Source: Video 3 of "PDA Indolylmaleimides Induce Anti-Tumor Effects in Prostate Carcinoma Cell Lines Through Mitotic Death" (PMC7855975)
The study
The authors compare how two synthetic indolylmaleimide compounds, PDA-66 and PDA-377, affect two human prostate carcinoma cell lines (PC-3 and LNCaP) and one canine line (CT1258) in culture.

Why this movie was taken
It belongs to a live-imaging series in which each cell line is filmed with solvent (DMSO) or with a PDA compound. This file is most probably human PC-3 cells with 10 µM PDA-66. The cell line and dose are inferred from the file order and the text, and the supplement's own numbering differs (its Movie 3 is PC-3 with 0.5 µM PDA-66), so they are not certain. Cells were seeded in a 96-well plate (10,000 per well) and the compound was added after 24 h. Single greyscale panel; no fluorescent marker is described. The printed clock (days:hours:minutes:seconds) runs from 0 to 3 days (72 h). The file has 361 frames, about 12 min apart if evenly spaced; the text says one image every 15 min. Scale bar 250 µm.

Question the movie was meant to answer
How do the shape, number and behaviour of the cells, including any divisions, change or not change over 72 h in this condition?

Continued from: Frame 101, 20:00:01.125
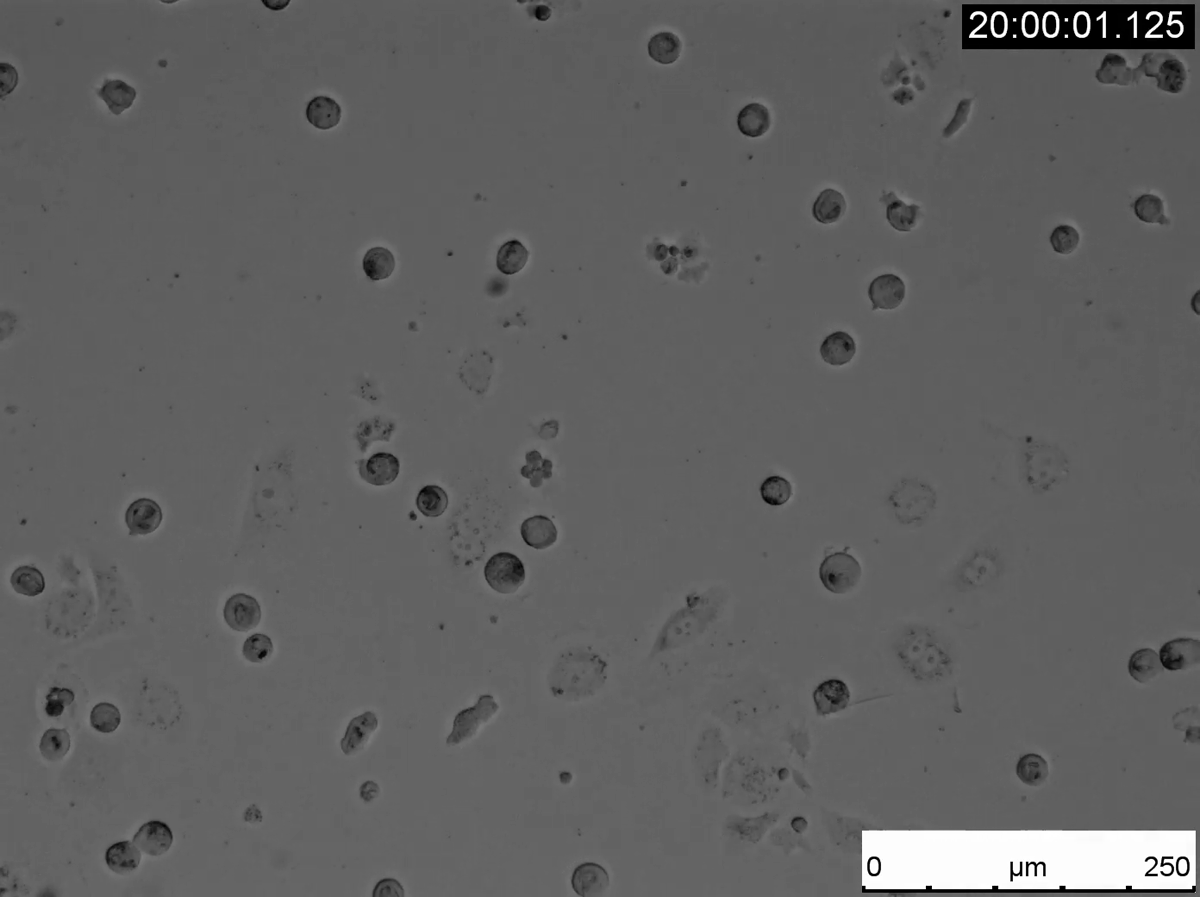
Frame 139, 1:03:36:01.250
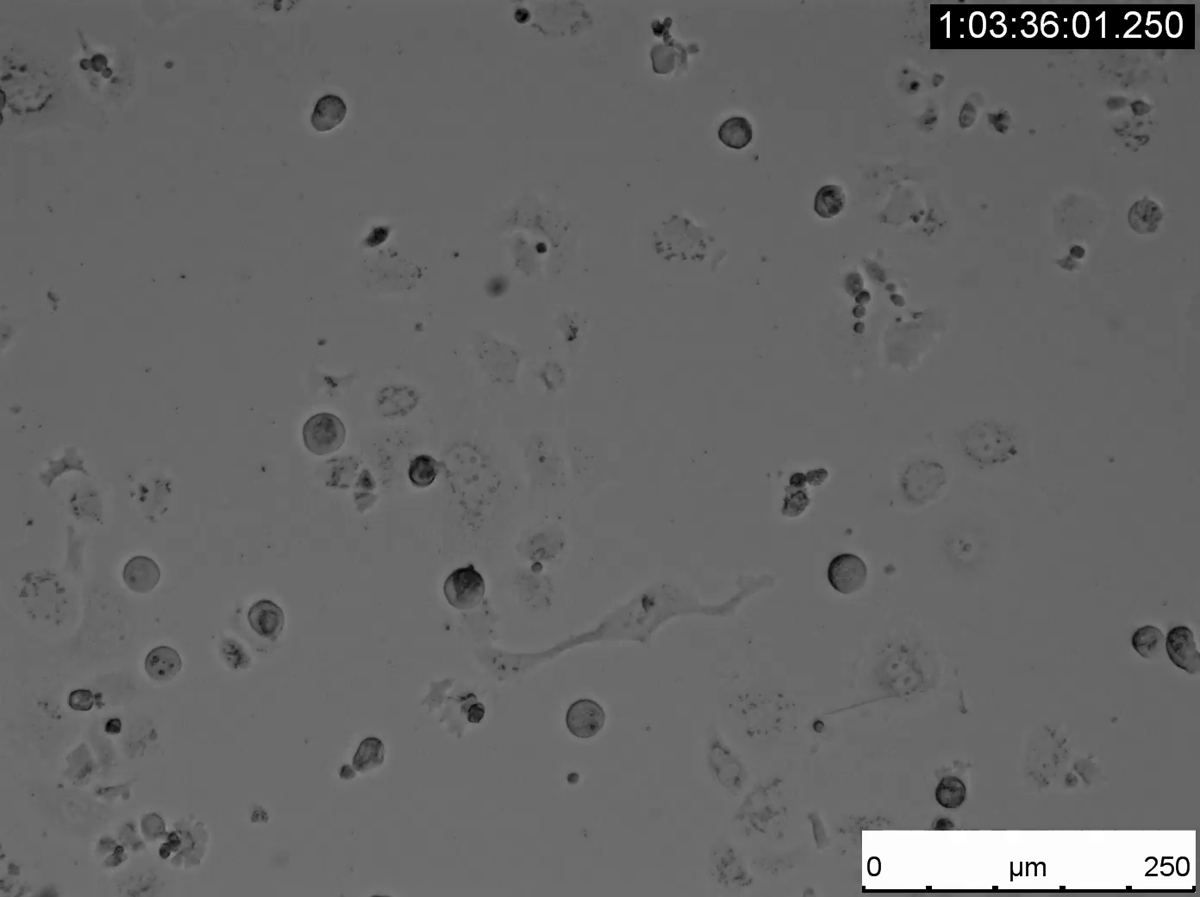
The population is now leaving the rounded state faster than it enters: round cells fall from roughly 35 to about 15, while thin, speckled cells and beaded fragments accumulate. The sphere above the large one shows the sequence: it lobes by 23:48, is a clover by 25:00, and its pieces have flattened by 26:24. The upper-middle fragments merge into one speckled disc, so some lobes probably stayed connected. Mitotic slippage with failed cleavage would do this. The specks are probably vesicles or lipid droplets, which build up in arrested and slipped cells in other work (PMC6258763), though micronuclei are possible. The earlier clover also re-flattened, so it wasn't simply dying; beads left beside sheets may be dead fragments.

Below the upper-right sphere, one cell becomes two-lobed by 23:48 but later joins a multi-lobed cluster, so this isn't convincing division.

Spread cells still round up: the granular disc by 21:12, the tall spread cell at left by 26:24. The large sphere remains single after 20.6 h. The broad flat cell beside the cluster now shows several pale compartments with nucleolus-like dots, although I never saw it round, so a multi-part nucleus need not come from slippage. The triangular cell has stretched to about 230 µm, arguing against complete microtubule loss there.

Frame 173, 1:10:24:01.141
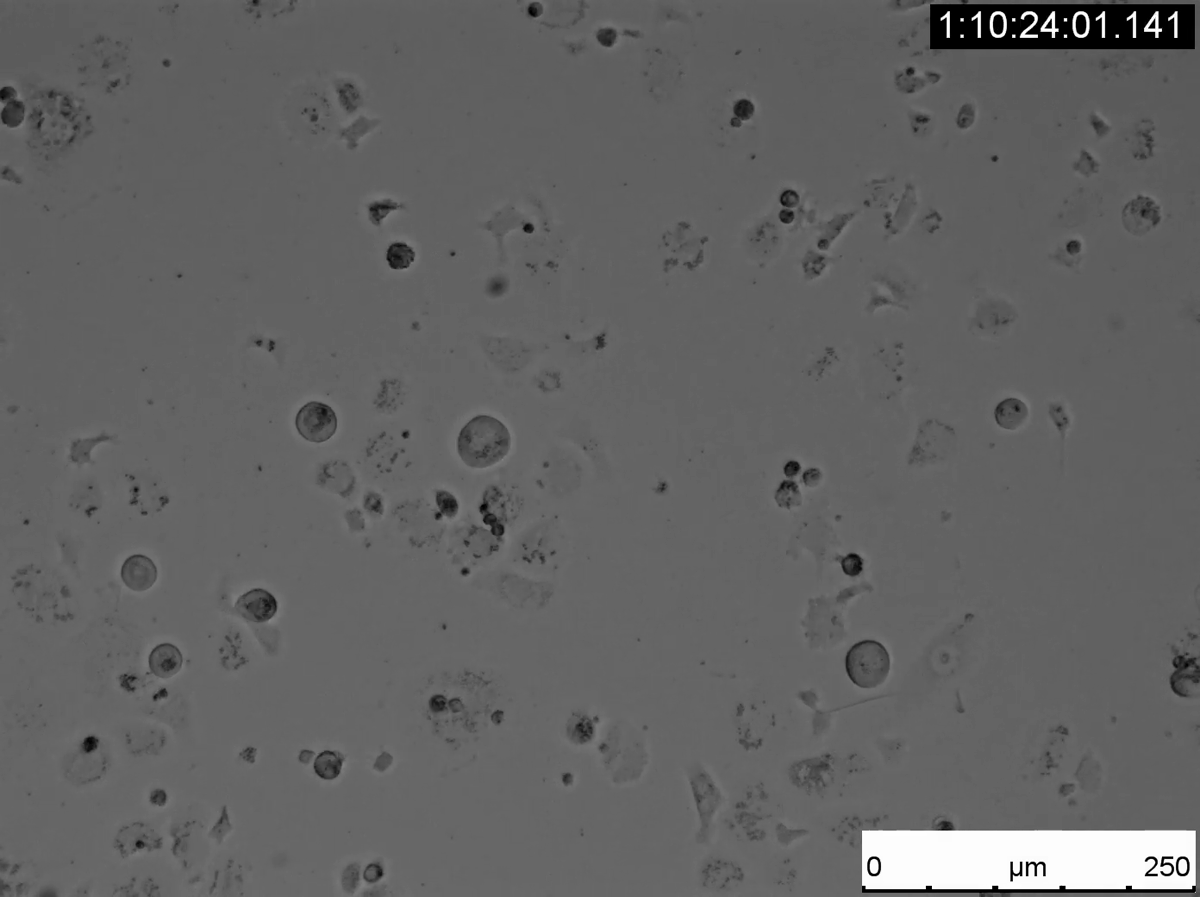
Long-rounded cells keep leaving that state by breaking up and re-flattening, leaving only about ten round. The dark sphere beside the small cluster is the large sphere that formed at 07:00; it holds until 32:24, is lobed by 32:36 and is speckled sheet with dark beads by 34:24. It stayed rounded about 25.4 h, which fits checkpoint arrest and then slippage with disordered cleavage. Its neighbour in the cluster lobes and flattens within about 3.5 h. The top-centre sphere breaks up at about 31:00 into a faint sheet and dark beads, so part re-adheres and part is probably shed or dead.

Meanwhile, two large cells that had stayed flat, with several pale nucleolus-bearing compartments, round up: one at lower right at 34:00, one beside the cluster between 34:12 and 34:24. The lower-right cell showed two nuclei within the first hours and never rounded before now. The cluster one is about 39 µm wide, against about 25 µm for a typical sphere at 14:24. They are probably binucleate or polyploid cells entering mitosis late, but contraction is possible.

At right, a spread cell separates into a round body and a small tailed piece via a thin thread, too unequal for normal division. The triangular cell retracts its tails and crawls left onto old dark beads, where it flattens into a speckled disc.

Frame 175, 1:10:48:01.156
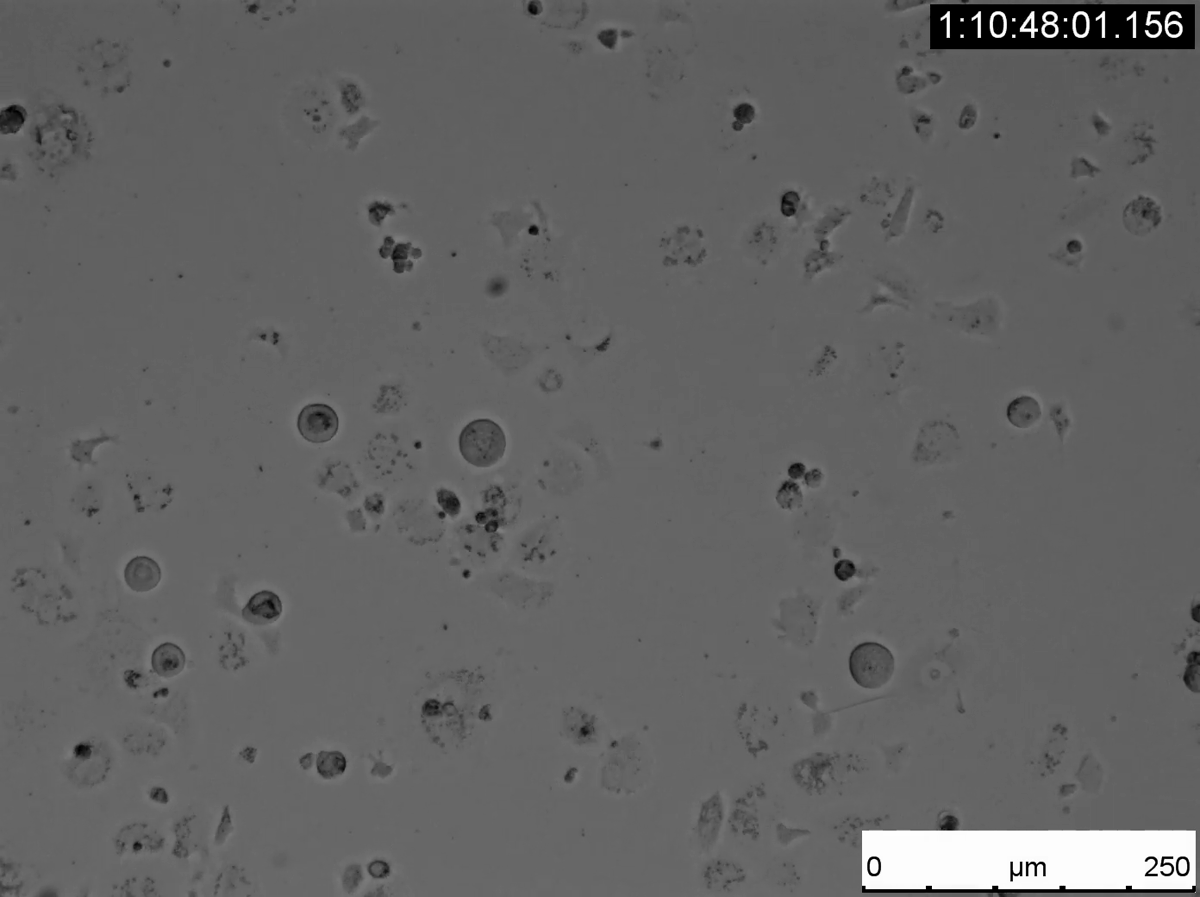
Cells still enter and leave the rounded state side by side. The large cell beside the small cluster finishes rounding, narrowing from about 39 to 36 µm as its irregular interior becomes more even, probably as its cortex pulls a low dome into a sphere. The lower-right sphere also tightens to about 35 µm and stays single. Both are still much wider than the usual 25 µm, nearly three times the volume if spherical, which supports an enlarged, probably polyploid cell; DNA content itself is not shown.

Well above the cluster, toward the upper left, a small, dark round cell turns ragged within 12 min and is a cluster of lobes by 24 min. Bleb-like cortical failure fits that speed, but slippage and apoptosis remain equally open until the lobes re-spread or stay as beads. At far left, two touching round bodies become one compact body, suggesting that they were still connected, or overlap.

Attached cells still remodel: a pale cell at upper right stretches to roughly 50 µm, while the tailed piece at right retracts its tail. I see no equal division.

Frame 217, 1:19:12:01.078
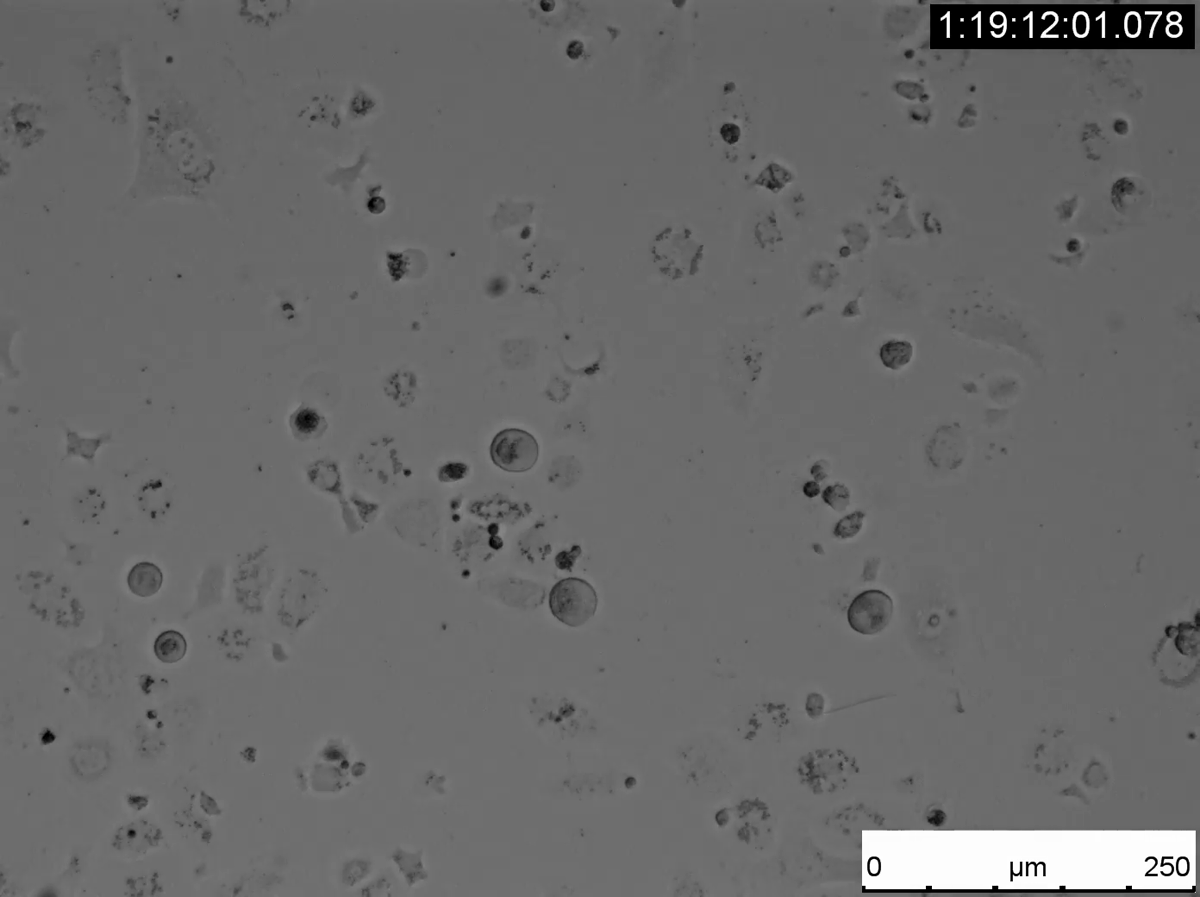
Break-up and re-spreading continue while cells keep entering the rounded state, leaving about six large spheres. At left, a dark round cell lobes by 37:36, and by 39:00 its lobes have merged into two broad speckled sheets of similar size. They formed from at least five lobes, not by one furrow, so this is disordered cleavage rather than a normal division. The right-hand sphere also breaks and flattens between 38:12 and 39:00. By contrast, the lobes noted last time draw back into one compact dark body by 35:48, which later carries a pale rounded bulge and never re-spreads, so death looks likelier there.

Below the small cluster, the triangular cell leaves the dark beads, moves off again, and stretches to about 200 µm by 37:00. Within the next 72 min it snaps in its tail, passes through a ruffled mass and is a sphere by 38:12, its first lasting rounding. Beads it carried end up outside it. This sphere and the two earlier large ones remain single; dark clumps in the one beside the cluster shift without clear anaphase.

At upper left, a cell crawls in and spreads into a broad sheet with pale, nucleolus-bearing compartments ringed by specks, possibly a lobed nucleus or several nuclei, as slippage could produce.

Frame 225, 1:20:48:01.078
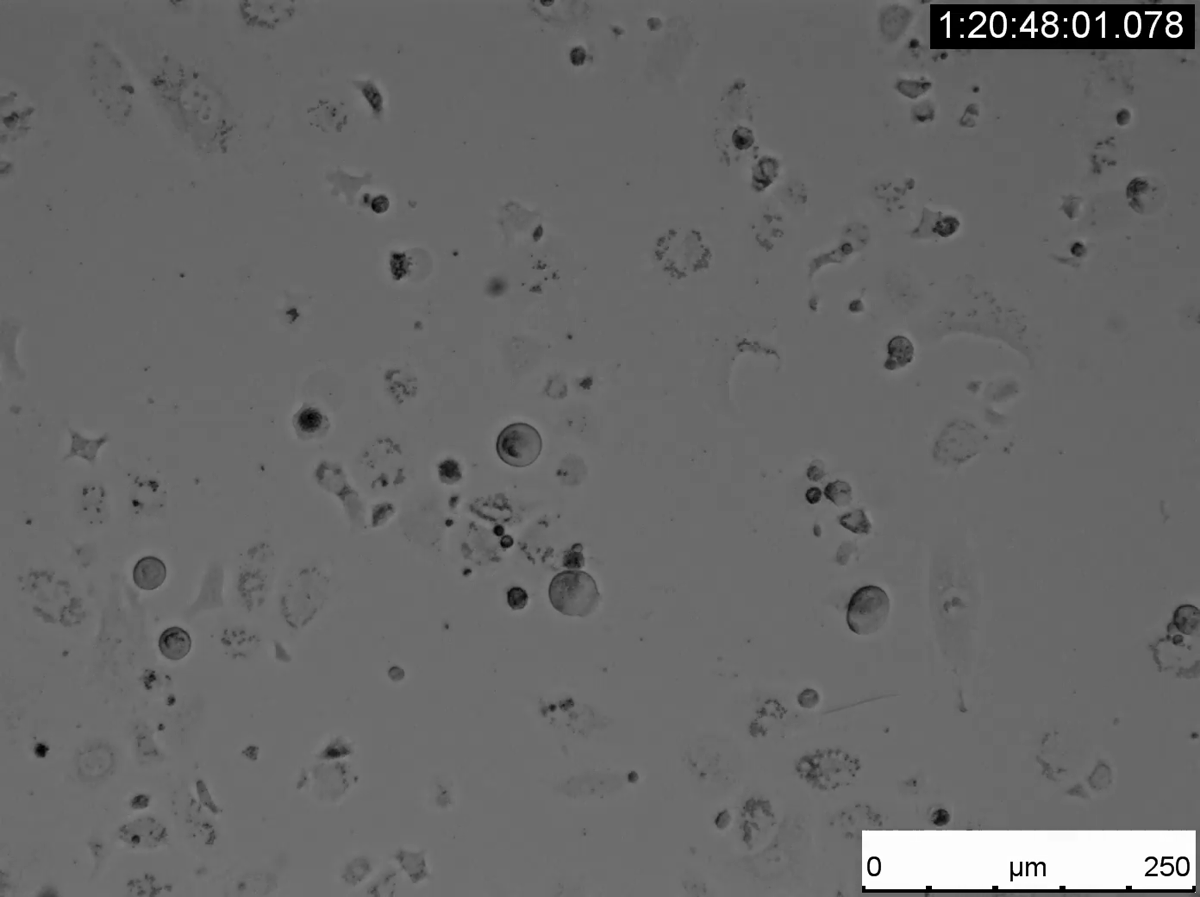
Thin, flattened cells are now contracting abruptly into arcs, which probably reflects cortical tension pulling between a few remaining adhesions. In the open area right of the small cluster, a faint speckled cell keeps its shape until 44:36, then within 12 min its specks lie along an arc above a concave edge. A similar crescent above the cluster contracts into a dark bar by 43:48 and a small dot by 44:36. At right, a spread cell also gains a concave margin by 44:12. Myosin contraction would produce such arcs, though a moving cell with two trailing tails would look alike.

A pale flat cell below the cluster gives way between 44:12 and 44:24 to a dark body under 20 µm wide, small enough to suggest contraction of a fragment, or death, rather than mitotic rounding.

The dark round cell at upper right becomes unequally lobed. The other five large spheres stay single, though the lower-right one becomes oval. Its flat neighbour elongates, so some polarity persists. Three small round bodies right of the cluster remain separate and do not re-spread, so they are probably dead remnants. I see no equal division.

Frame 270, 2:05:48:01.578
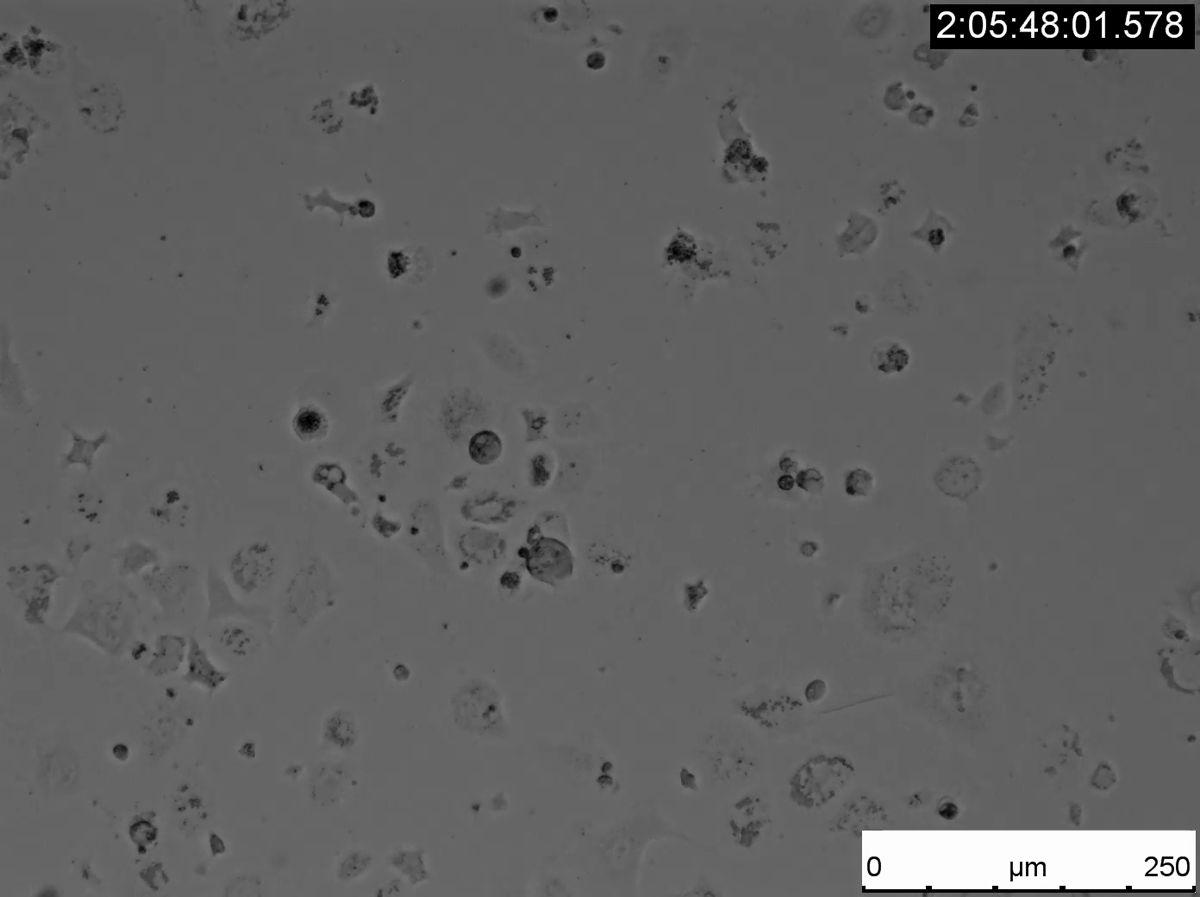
The culture is now leaving the rounded state without replacing it: few new large spheres appear, and of about six only the one below the small cluster is still large, with a bulging, uneven rim. The lower-right sphere, formed from the binucleate cell, breaks into ruffled lobes by 45:24 after about 11 h round. By 46:24 it is a scalloped sheet about 70 µm wide, briefly split by a pale seam, but the seam is gone by 48:24 and one cell with several nuclear compartments remains. Failed or reversed cytokinesis fits well. The sphere beside the cluster breaks up at about 50:00, after 15 h; from 51:48 a single sphere about 25 µm wide lies on a new speckled sheet, so only part re-spread. Both left-hand spheres also lobe, at 45:48 and 48:36, and give way to flat or ragged cells. This fits slippage without orderly cytokinesis; fewer entries could mean that surviving cells have stalled in interphase.

Contraction can also occur without mitotic-type rounding: a granular ring-like cell above the cluster collapses by 46:24 into a ragged, dark clump, perhaps dying. The crescent cell in the open area re-forms its arc by 49:12 and crawls about 60 µm until it reaches that clump. I see no equal division.

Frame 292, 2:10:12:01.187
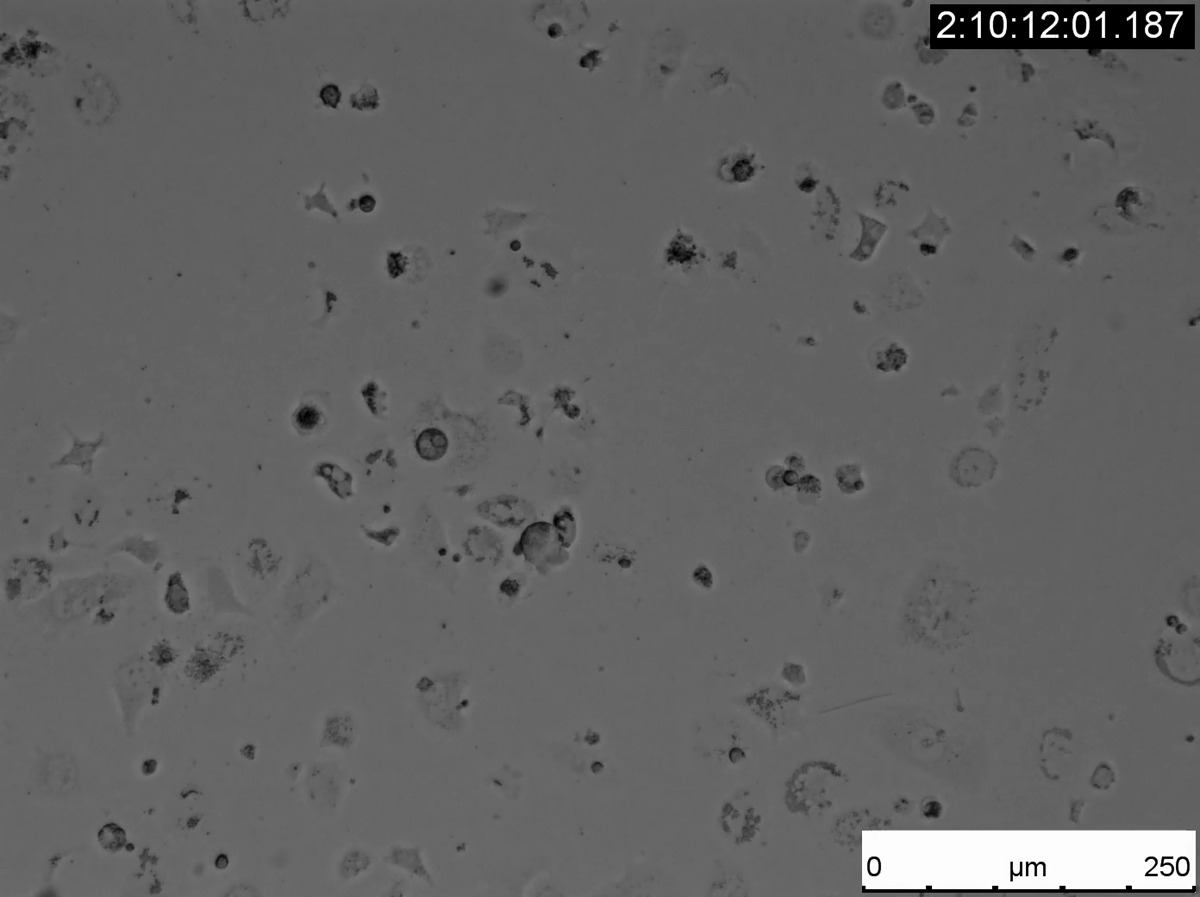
The surviving cells can still contract, re-spread and move, but large spheres are not rebuilding, so the population seems held in abnormal interphase or slow decline. At lower left, a dark, flattened cell contracts into a compact round body by about 54:36. A second dark body lies beside it at 56:00, and by 58:12 granular, ragged sheets occupy that area. Rounding that lasts only a few hours fits contraction or early slippage better than the long arrests seen before, though the crowding prevents firm tracking.

The crescent cell in the small cluster crawls roughly 50 µm upward, stretches into an arc, then becomes lobed by 58:12, so motility persists without stable shape. The 25 µm sphere beside it shifts about 35 µm but never leaves the speckled sheet beneath it, so it is probably a rounded part still connected to that cell. The large cell below gains pale bulges without dividing.

A speckled piece at upper left contracts by 55:12 into a small dark sphere and stays so, and may be dying. The ragged dark clump does not re-spread by itself, but the crescent cell's granular sheet now lies against it, so its fate is unclear. I see no equal division.

